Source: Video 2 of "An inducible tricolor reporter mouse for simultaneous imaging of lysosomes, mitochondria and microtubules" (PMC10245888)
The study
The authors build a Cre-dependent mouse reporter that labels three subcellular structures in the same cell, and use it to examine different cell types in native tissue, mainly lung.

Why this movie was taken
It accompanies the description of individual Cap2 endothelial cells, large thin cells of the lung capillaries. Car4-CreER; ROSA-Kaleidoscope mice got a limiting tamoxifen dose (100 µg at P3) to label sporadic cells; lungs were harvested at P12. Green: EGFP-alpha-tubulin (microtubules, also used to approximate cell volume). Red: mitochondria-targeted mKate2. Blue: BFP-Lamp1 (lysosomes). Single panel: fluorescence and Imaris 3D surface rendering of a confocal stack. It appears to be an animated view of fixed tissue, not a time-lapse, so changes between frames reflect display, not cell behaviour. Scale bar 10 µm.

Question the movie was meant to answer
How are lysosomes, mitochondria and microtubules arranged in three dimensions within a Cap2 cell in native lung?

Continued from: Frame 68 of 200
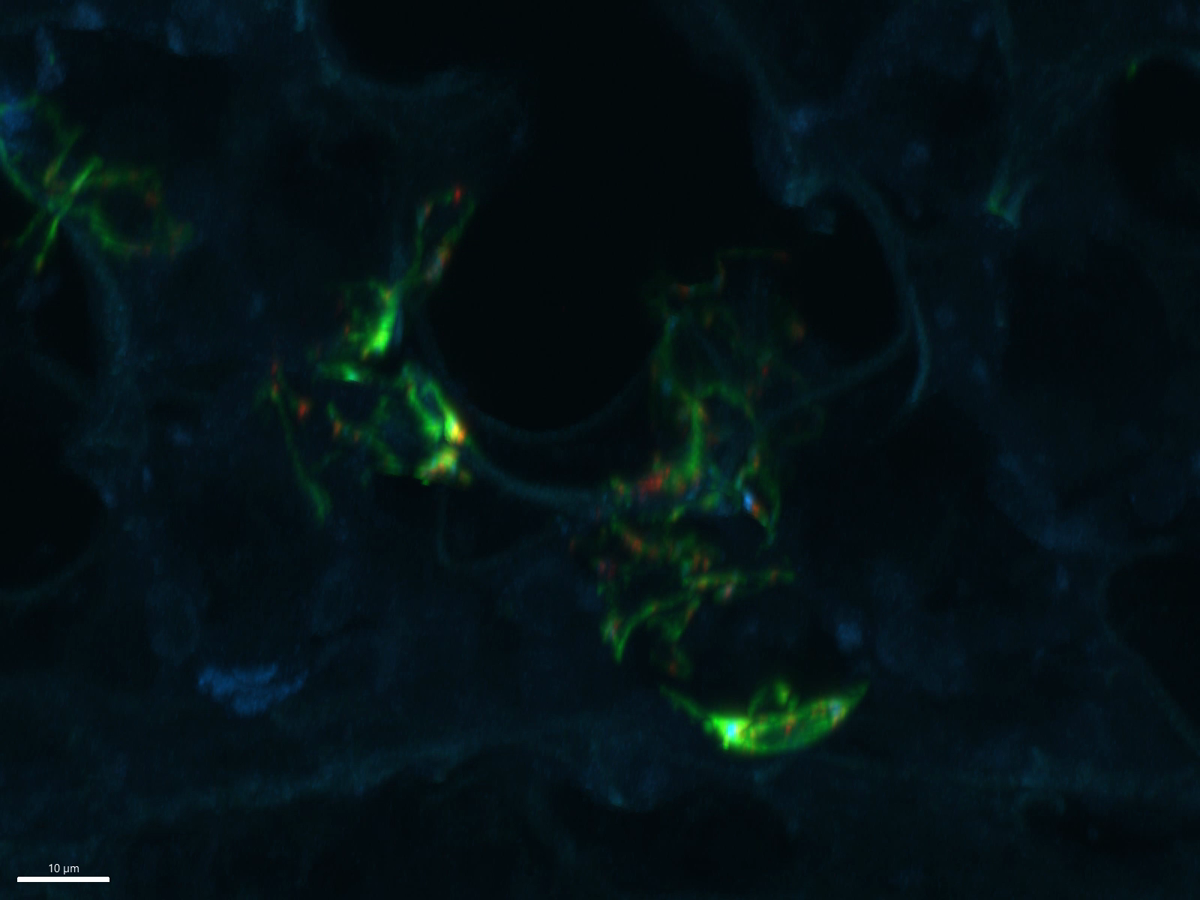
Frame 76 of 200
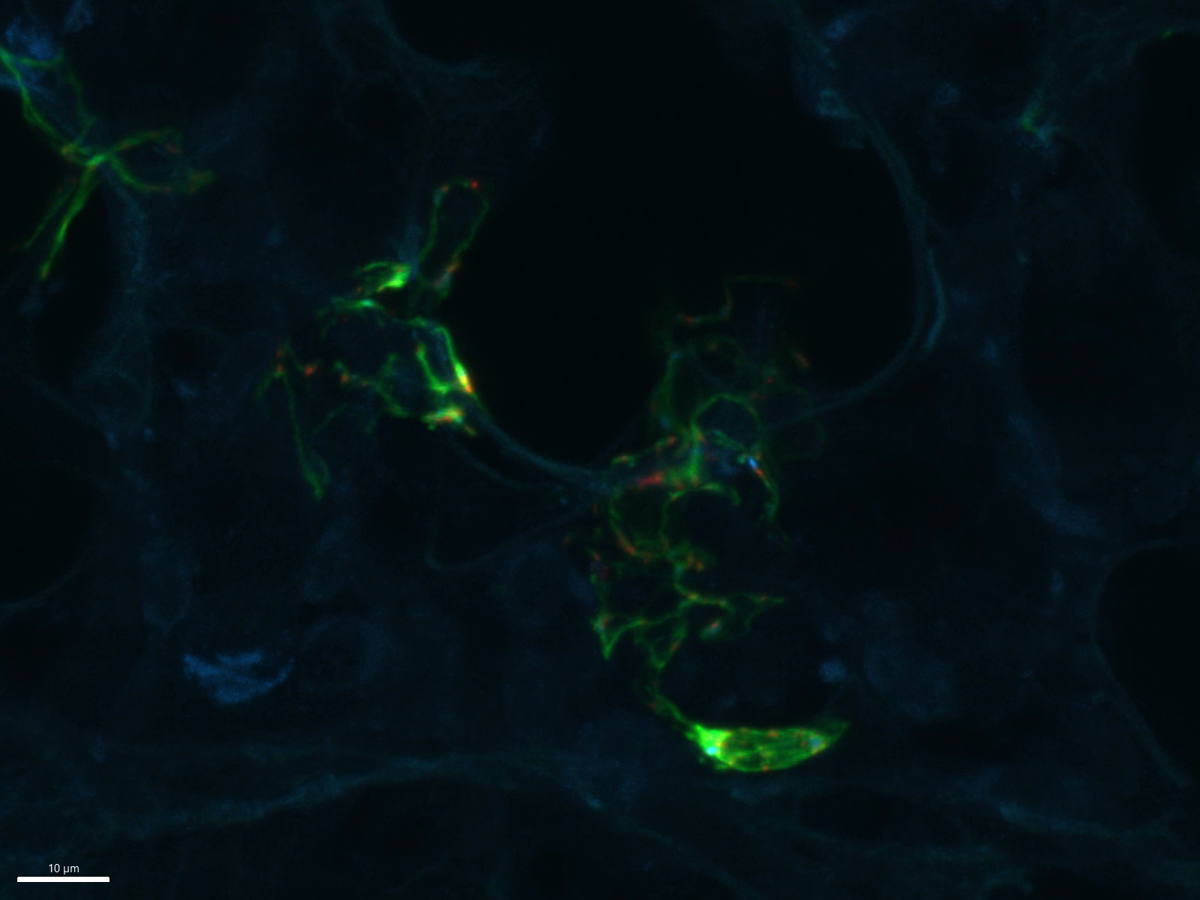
The fixed cell is unchanged, but turning it toward face-on makes the body-net link much stronger. The tapering strand and the faint loop now line up as a narrow, tubulin-lined neck running from the body's bright end into the net, with mitochondrial signal along it. The gap I described at frames 49-67 was therefore probably a product of viewing angle, and one continuous cell is now the better reading.

The net reopens into meshes about 6-8 µm across, and many mitochondria lie as short or curved pieces on the tubulin rims, with few in the openings. This fits pores bordered by thin cytoplasm, where organelles have room only in the strands. The bright lysosomes keep their places at both ends of the body and at the midway spot beside a mitochondrion, so those positions are not chance overlaps from one angle. The dim BFP-Lamp1 spots on the side branch, at the mesh corner and in the far arms also stay on the net, which makes them more likely to be small lysosomes of this cell.

The arc toward the second network separates into two strands without evident tubulin or mitochondria, again favouring autofluorescent wall over a cellular bridge.

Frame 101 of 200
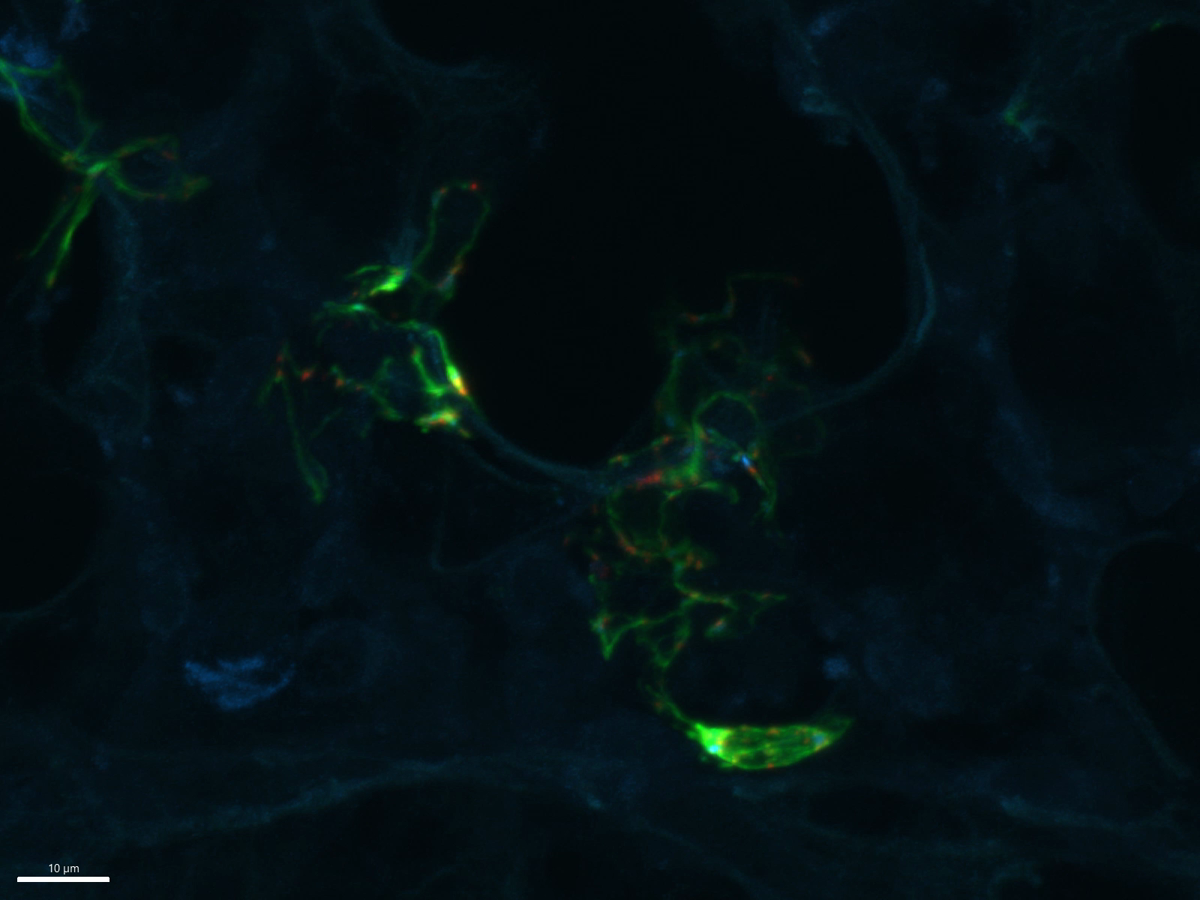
The fixed cell is unchanged: the view tilts away and returns almost to its starting angle, testing which organelle positions hold in depth. The tubulin-lined neck stays joined to the body throughout, further supporting one continuous cell. Lysosomes remain at both ends of the body, and the midway lysosome stays beside its mitochondrion even as the nearby loop flattens and reopens, so these associations probably reflect real proximity.

When the body broadens, its tubulin focus spreads into a cap several micrometres wide, with the BFP-Lamp1 spot toward one side. That looks more like thick cytoplasm packed with microtubules at one pole of the nucleus than a single compact organizing centre, though a centrosome could lie within it. I therefore gave the lysosome cluster too much weight as evidence for that identity. Small mitochondria dot the body's margins around the dimmer interior, consistent with an unlabelled nucleus confining organelles to a thin surrounding shell.

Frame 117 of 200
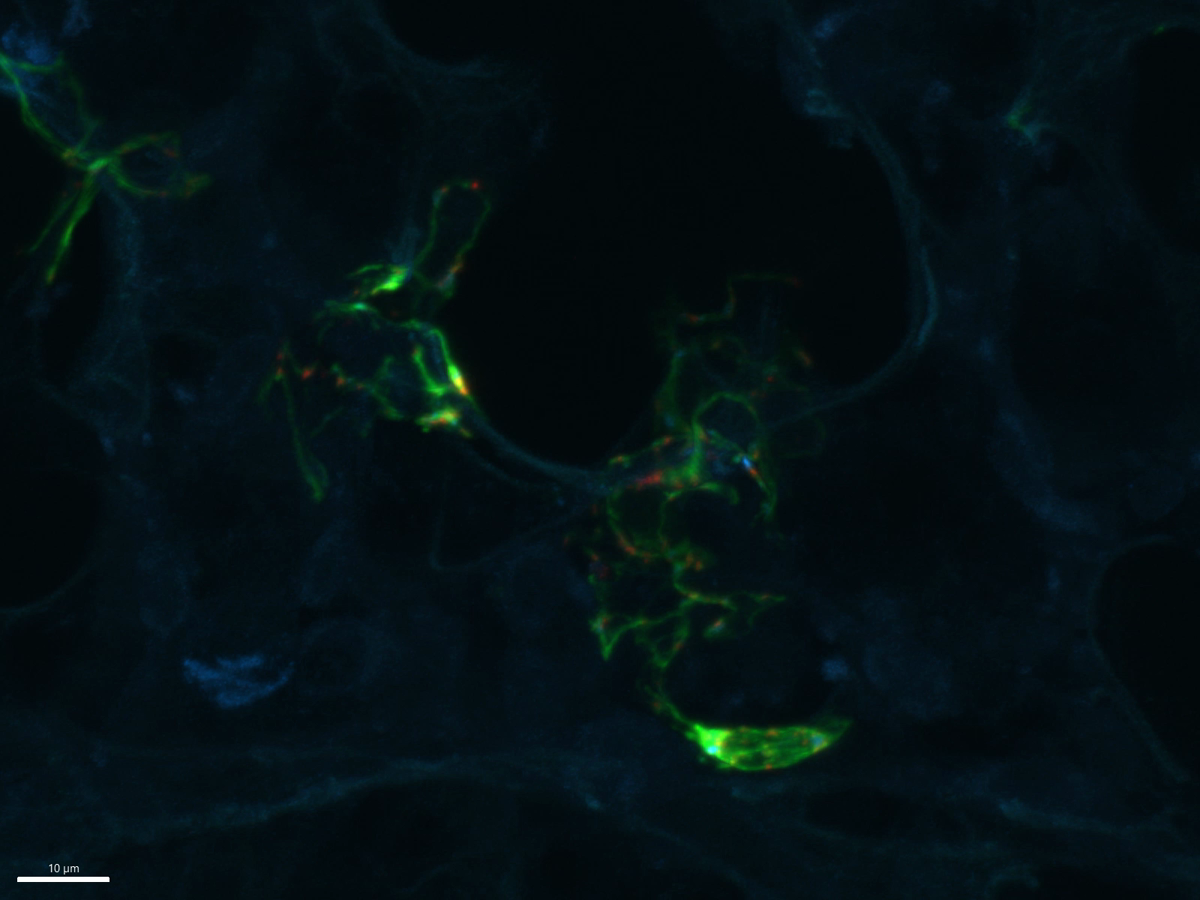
The fixed cell shows no visible change and the view stays almost still, so this interval adds no new depth information. The tubulin-lined neck still joins the body to the net, and BFP-Lamp1 keeps its spots at both ends of the body and beside the midway mitochondrion.

The steady view does let the neighbouring labelled network serve as a comparison. It too carries mitochondria far along thin tubulin strands, and its strongest mitochondrial signal coincides with two short, tubulin-rich thickenings beside the airspace. Thicker cytoplasm at such sites would probably leave room for both microtubules and organelles, much as the midway cluster does in the main net, although overlapping strands could also brighten both signals. The similar arrangement suggests that dispersed mitochondria are not peculiar to one cell, but the neighbour's identity is unconfirmed and the faint arc between the two still lacks evident tubulin.

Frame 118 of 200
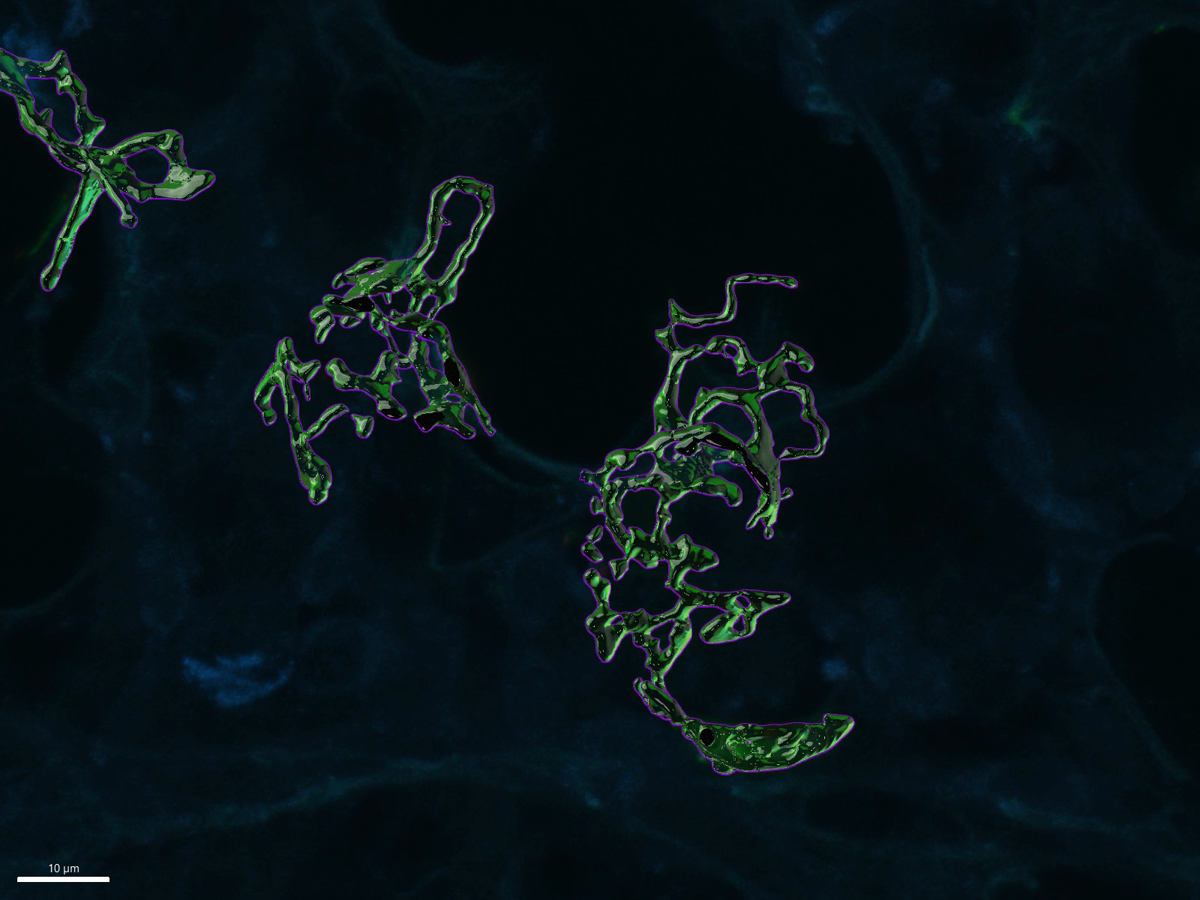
The fixed cell is unchanged; the tubulin signal is now traced as a surface that approximates the cell's volume. It shows a cell with one compact body about 17 µm long that spreads most of its reach through narrow, branching arms. A slender neck joins body to net, again favouring one cell, and several arms close around gaps from about 2 to 7 µm across, with the midway loop enclosing about 5 µm. That fits a perforated Cap2 net, which in other work gives a wide gas-exchange area with little cytoplasm.

The surface depends on an intensity cutoff, which can thicken strands and drop thin cytoplasm. Small detached pieces beside the net are therefore probably parts of the cell whose connections are too dim to trace. The arc toward the neighbouring network gets no surface, as expected for autofluorescent wall, so the two networks remain unlinked. Dark ovals fall where tubulin or organelle signal was brightest, so they are probably rendering effects, not pores. Mitochondria and lysosomes are now largely hidden.

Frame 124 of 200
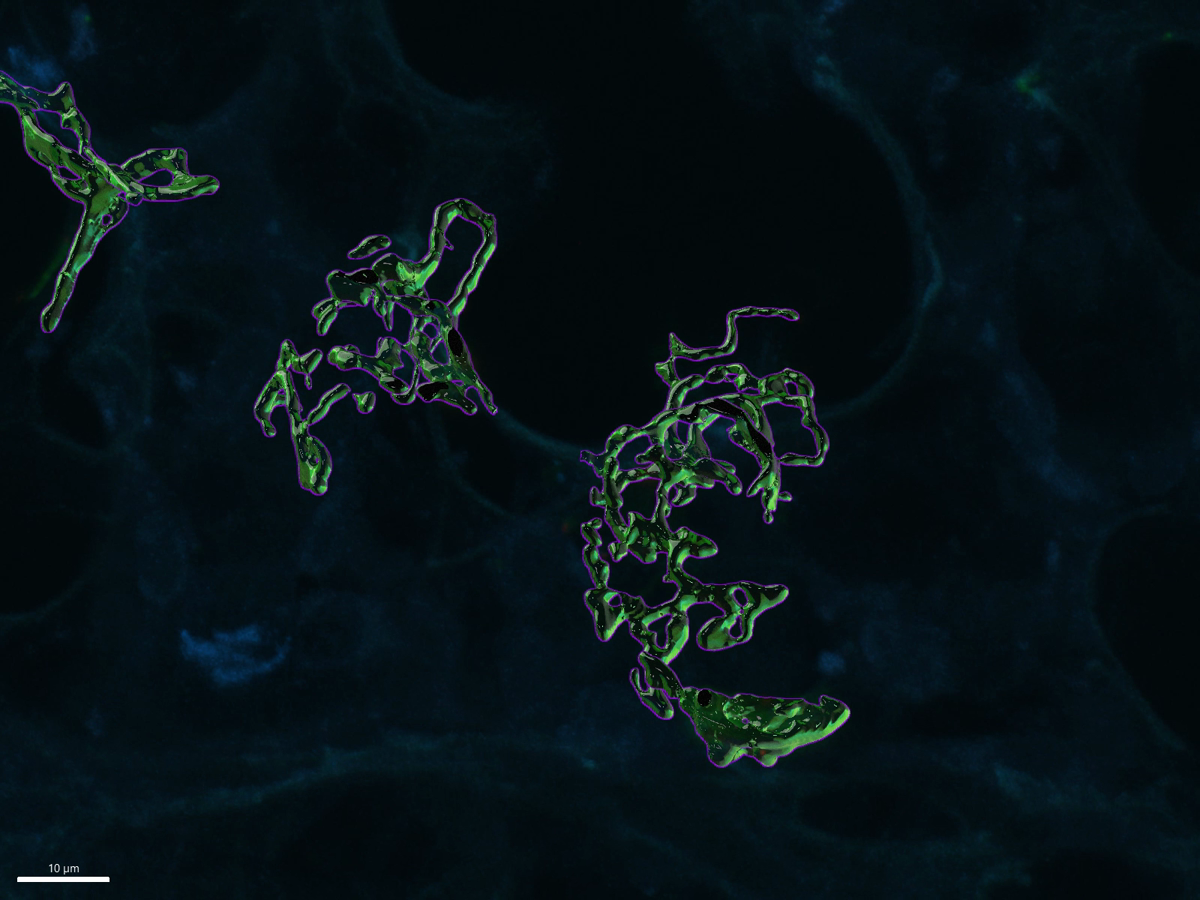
The fixed cell is unchanged; as the view tilts, its tubulin-derived surface shows that different regions face different ways, as expected for a thin net curved through the alveolar wall. The far meshes flatten as their arches draw together, while the openings near the neck and the loop on the side branch stay visible. Those loops persist on a continuous surface through the tilt, so they are more likely true pores than strands crossing at different depths.

The body broadens from about 6 to 8 µm at nearly constant length, and its outer edge becomes lobed. The lobes could be cytoplasmic folds around the nucleus, but the surface inherits axial blur, so their depth is uncertain.

The neck separates into two arms: one still appears to reach the body, while the other ends in a blunt hook, probably a short side branch. This keeps one continuous cell likely, but means the neck is narrower than it looked. Mitochondria and lysosomes remain largely hidden.

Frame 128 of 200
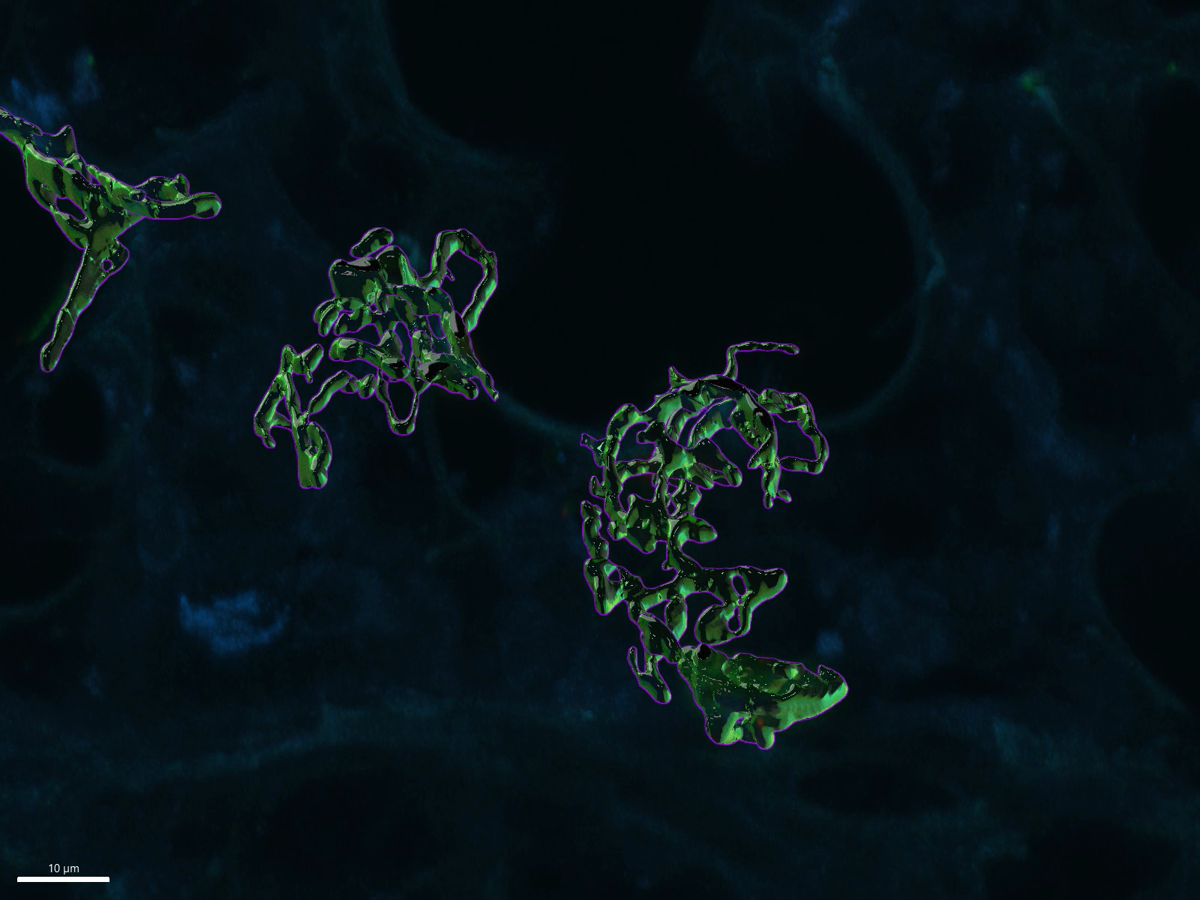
The fixed cell is unchanged; further tilt shows how much of its apparent thickness lies in depth. The body broadens from about 8 to 11 µm at nearly constant length, while the net shortens in projection and its far arches fold almost edge-on. Arms there now look like deep ribbons, not slender tubes. Real flattened cytoplasm could give this shape, but because all the structures deepen together, axial blur probably contributes, so the surface likely overstates the cell's volume.

The small loops near the neck and on the side branch stay open, further supporting true pores. The neck still meets the body, and the blunt hook still ends beside it. In the neighbouring network, one arch shortens as a separate loop opens below, so it too is a curved net.

The body's outer lobes persist, with faint mitochondrial signal showing near them. This suggests organelle-containing cytoplasm at the body's margin, although most mitochondria and lysosomes remain hidden.

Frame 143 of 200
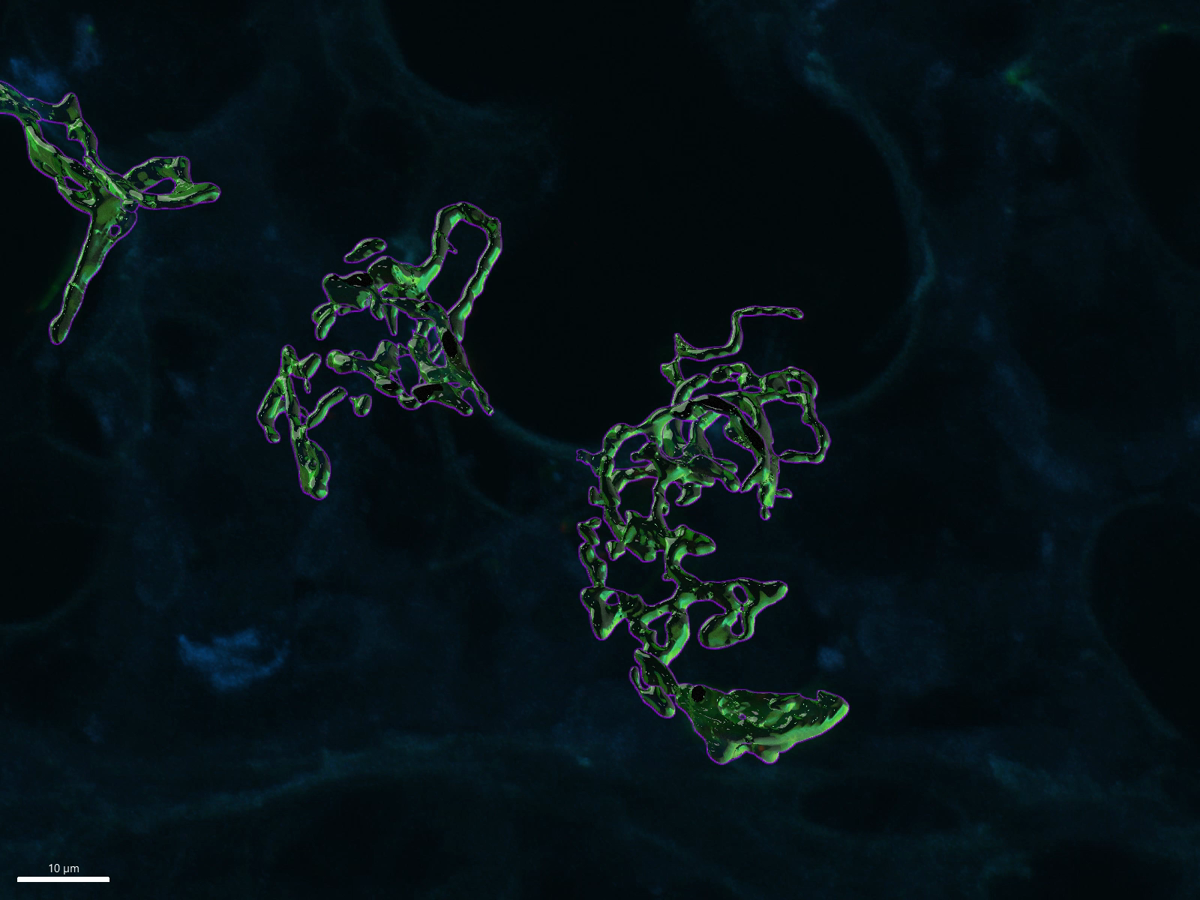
The fixed cell is unchanged; the view tilts slightly further, then swings back, and its far net proves to occupy several depths. A thin, kinked arm that lay close against the far arch now stands several micrometres beyond it, so the cell sends at least one fine process out of the main curve of the net, probably along another part of the alveolar wall. The small side-branch loop stays open throughout, strengthening the case for a true pore.

The body narrows from about 11 to 8 µm while still meeting the net through a slender neck, so one continuous cell holds up. The hook lies close beside this neck, consistent with a short side branch.

In the neighbouring network, the lower loop opens further at the steepest tilt, then foreshortens and folds out of sight as the view returns. The tubulin signal itself drew the same loop at a similar tilt near frames 12-18, so it is probably a real curved arm seen edge-on here, not an overlap. Other pieces of that network stay detached, so some of its links are thin or only apparent. Organelles remain mostly hidden.

